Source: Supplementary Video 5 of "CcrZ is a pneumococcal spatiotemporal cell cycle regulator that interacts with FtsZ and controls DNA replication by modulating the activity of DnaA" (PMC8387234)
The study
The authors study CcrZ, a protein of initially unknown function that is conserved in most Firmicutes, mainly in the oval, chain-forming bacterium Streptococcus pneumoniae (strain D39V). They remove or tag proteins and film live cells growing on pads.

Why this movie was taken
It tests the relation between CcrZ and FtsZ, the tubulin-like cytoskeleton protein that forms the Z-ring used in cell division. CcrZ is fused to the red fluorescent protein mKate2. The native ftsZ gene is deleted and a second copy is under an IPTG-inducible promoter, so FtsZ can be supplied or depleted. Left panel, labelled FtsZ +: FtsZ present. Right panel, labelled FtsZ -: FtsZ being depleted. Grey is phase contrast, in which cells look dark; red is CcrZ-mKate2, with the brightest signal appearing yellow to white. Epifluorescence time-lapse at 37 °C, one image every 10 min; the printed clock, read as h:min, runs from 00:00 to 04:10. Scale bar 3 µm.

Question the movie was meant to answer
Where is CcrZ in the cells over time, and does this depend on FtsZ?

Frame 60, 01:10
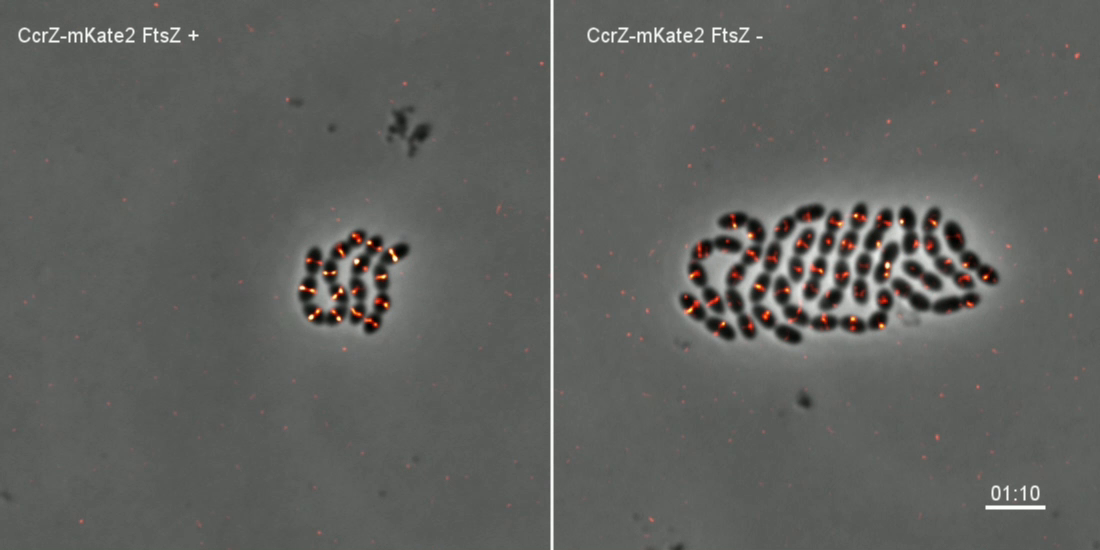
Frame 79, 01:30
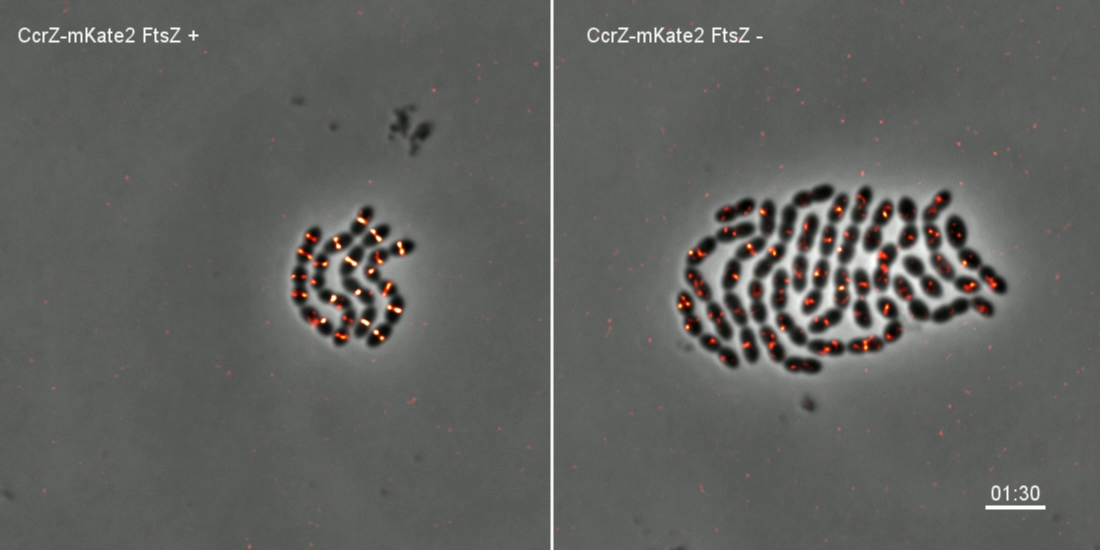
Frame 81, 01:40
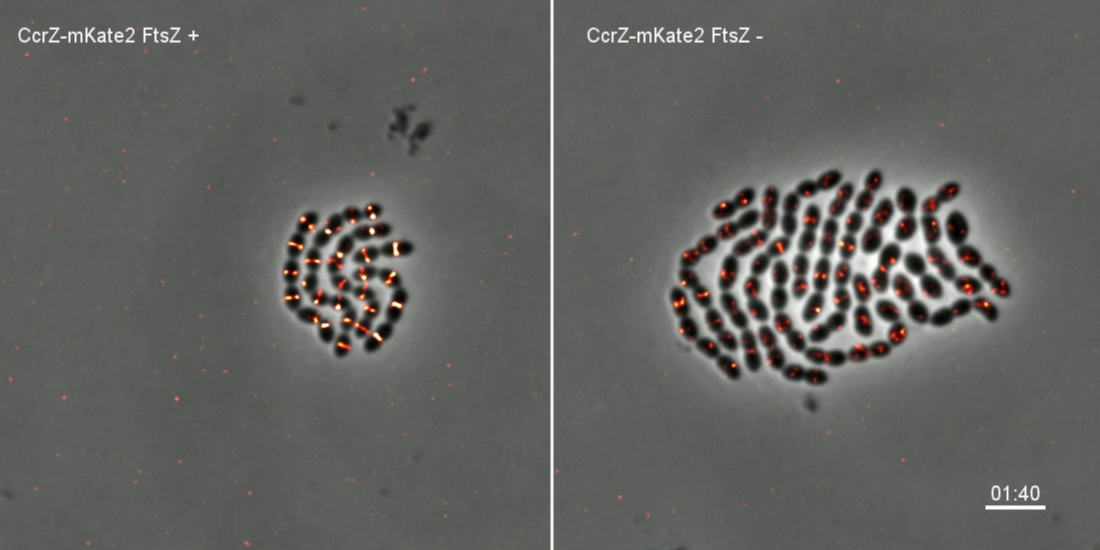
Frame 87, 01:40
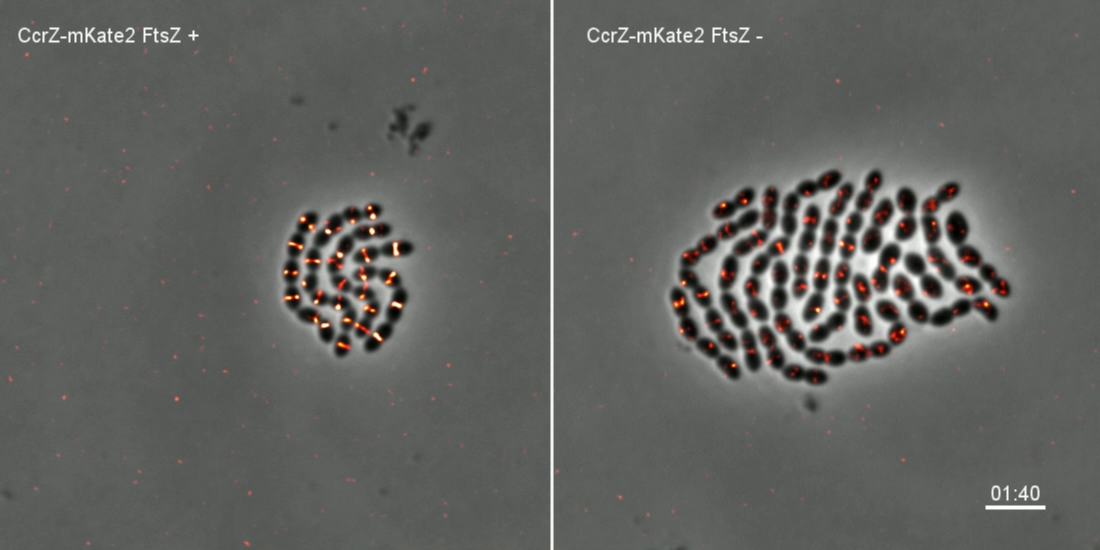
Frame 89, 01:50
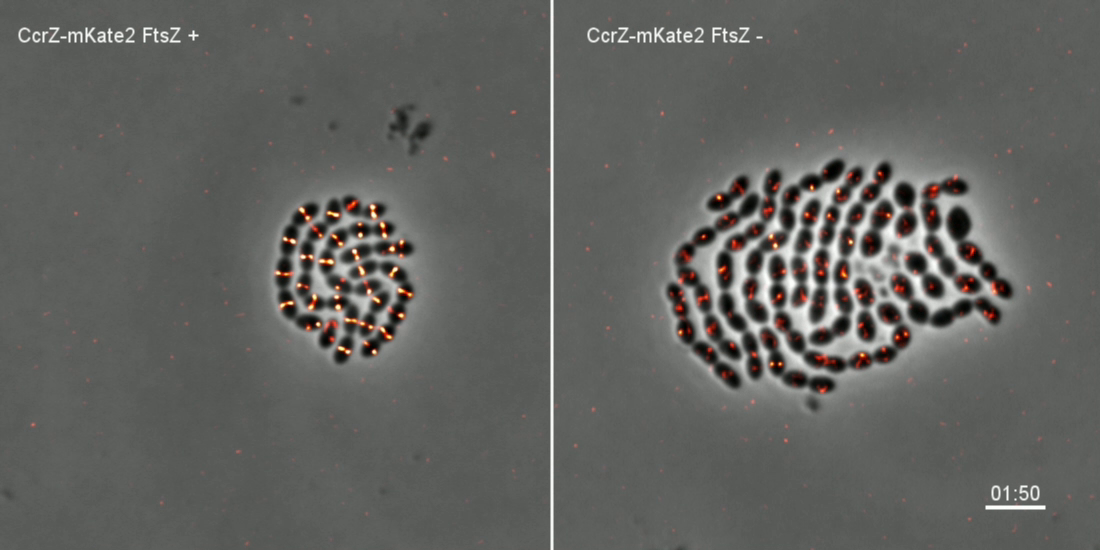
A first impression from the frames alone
CcrZ loses order about an hour before division stops. Frames: CcrZ bands begin breaking into dim, off-axis patches at about 01:00 and are lost from most cells by 01:40. Cells keep normal width and keep finishing constrictions, and their number levels off only from about 02:00. Inference: either CcrZ placement needs more FtsZ than closing an existing septum does, or CcrZ fails mainly in reaching the next midcell. It also suggests that a septum already under way can close without a visible CcrZ band. Known from other work (PMC8687745): FtsZ-depleted pneumococci can complete a division while EzrA fails to reach daughter equators.

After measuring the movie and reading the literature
CcrZ scatters before FtsZ-starved bacteria stop dividing
In the one filmed colony of pneumococci running out of the division protein FtsZ, the cell-cycle protein CcrZ lost its neat mid-cell bands roughly 15 to 45 minutes before cell number stopped rising, both because existing bands broke up and because newborn cells often failed to rebuild one.

CcrZ is thought to travel with the FtsZ ring from each closing septum to the next division sites. Does it lose its place in FtsZ-starved pneumococci before division stops, and why? The cause cannot be settled here, because FtsZ itself is not imaged and only one colony per condition is shown.

The ordering is seen, but the gap is shorter than claimed. I segmented the cells and scored whether CcrZ formed a narrow crosswise band. With FtsZ, 65-83% of cells were banded from 40 min on. Without it, banding fell from 11/15 cells at the start to 29/59 at 80 min and 26/88 at 100 min. Focus and bleaching do not explain this. Width stayed normal to about 02:10. Cell number went from 60 at 80 min to 88 at 100 min and 98 at 130 min; a stricter threshold puts the plateau at 120-140 min. Most bands are thus lost 15-45 minutes before arrest, not an hour.

Two things go wrong. Daughters often fail to rebuild a band: one frame after the split frame, 23/49, 18/50 and 9/38 were banded at successive stages, against 79/84 with FtsZ. Existing bands also break without division. At 80-100 min, 5/22 banded cells that did not split were still banded 10 minutes later, against 21/23 with FtsZ; a second segmentation gave 4/33 against 15/23. This goes against my earlier view that only the next site fails.

Can a septum close after its CcrZ band breaks? Sometimes, early: 16/24 (or 16/31) FtsZ-depleted cells that lost a band at 50-80 min split within the next 30 minutes. Later this is rare, 3/42 or 2/33 at 100-140 min. About half of the early losers kept CcrZ concentrated at midcell, so a weak ring may remain. A direct test of whether banded cells divide more often changed with segmentation and is discarded. In normal cells too, CcrZ leaves the old septum for the daughter sites.

The paper says CcrZ is 'rapidly mislocalized', and shows 0, 120 and 240 min and a lower oriC/ter ratio; I found no order of events. The nearest study already reports FtsZ disordered at 1 h of depletion, septal synthesis rings still present then, EzrA and FtsA rings persisting without new assembly, and some cells finishing a cycle. CcrZ following FtsZ's disorder fits that picture. What remains new is modest: CcrZ followed live, with bands that, unlike EzrA's, do not persist. A lower FtsZ need for closure than for CcrZ order is possible but untested.

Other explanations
1. CcrZ order needs more FtsZ than closure of the same septum (about 0.25; partly overlaps the best explanation). For: bands break in unsplit cells, and 16/24 or 16/31 of those lost at 50-80 min still split within 30 min. Against: 14-15 of these losses keep midcell-enriched CcrZ; later only 5/17 or 2/29, then 3/42 or 2/33 split. FtsZ level unknown.
2. Failure only at the next division site, as for EzrA (0.1). For: daughters do not regain bands. Against: band loss in unsplit cells.
3. No true lag: CcrZ and septum fail together and the count lags because open septa take time to close. Not excluded without FtsZ imaging; for early losses, splitting after band loss speaks against it.
4. Rounding or swelling (0.03): width is normal at 80-120 min.
5. Focus, bleaching or display scaling (0.03): sharpness and mean red argue against; whether the panels share a display scale is unknown.
6. Newborn-cell sampling: explains part of the 90-min dip only; 20-30% persists at 100-130 min.

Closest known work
PMC8687745 (opened), nearest: same organism, FtsZ depletion; FtsZ disorganised at 1 h, EzrA/FtsA rings can persist but are not newly assembled, some cells finish a cycle, FDAA rings present at 1 h and largely absent by 2 h. What is left as new: CcrZ itself, followed live, and that CcrZ bands also break in unsplit cells, unlike the reported persistence of EzrA and FtsA rings.
PMC8387234 (source, opened): CcrZ mislocalised on depletion; order not given.
PMC7921118 (opened): B. subtilis, FtsZ pool depleted by ADEP; early rings disintegrate (323/323), late rings finish (140/140). Other species and method.
PMC6386697 (opened): pneumococcal FtsZ moves to equators; septal synthase motion not correlated with treadmilling.
PMC10994846, PMC9135335: search listings only.

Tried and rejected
- My first draft's claim that failure at the next site is the main cause: rejected, because bands also vanish in unsplit cells.
- Whether banded cells divide more often: 23/27 against 10/27 at 60 min when red pixels are filled (p=0.0006), but 12/22 against 14/31 without fill (p=0.58). Discarded: CcrZ brightness at the neck biases split detection in both versions.
- Midcell enrichment before a split at or after 90 min (18/20; no fill 21/25) as proof of an intact ring: rejected. Only 8/20 and 5/25 met the band test, and non-splitting cells are often enriched too (38%; 72/157 size-matched).
- In the no-fill version FtsZ+ splitters were enriched in only 33/50 cases (11/13, 2/5, 20/32), against 53/55 with fill: segmentation matters.
- Plain axial peak position: uninformative.
- Counts at four split sensitivities and three thresholds all plateau between about 100 and 140 min.

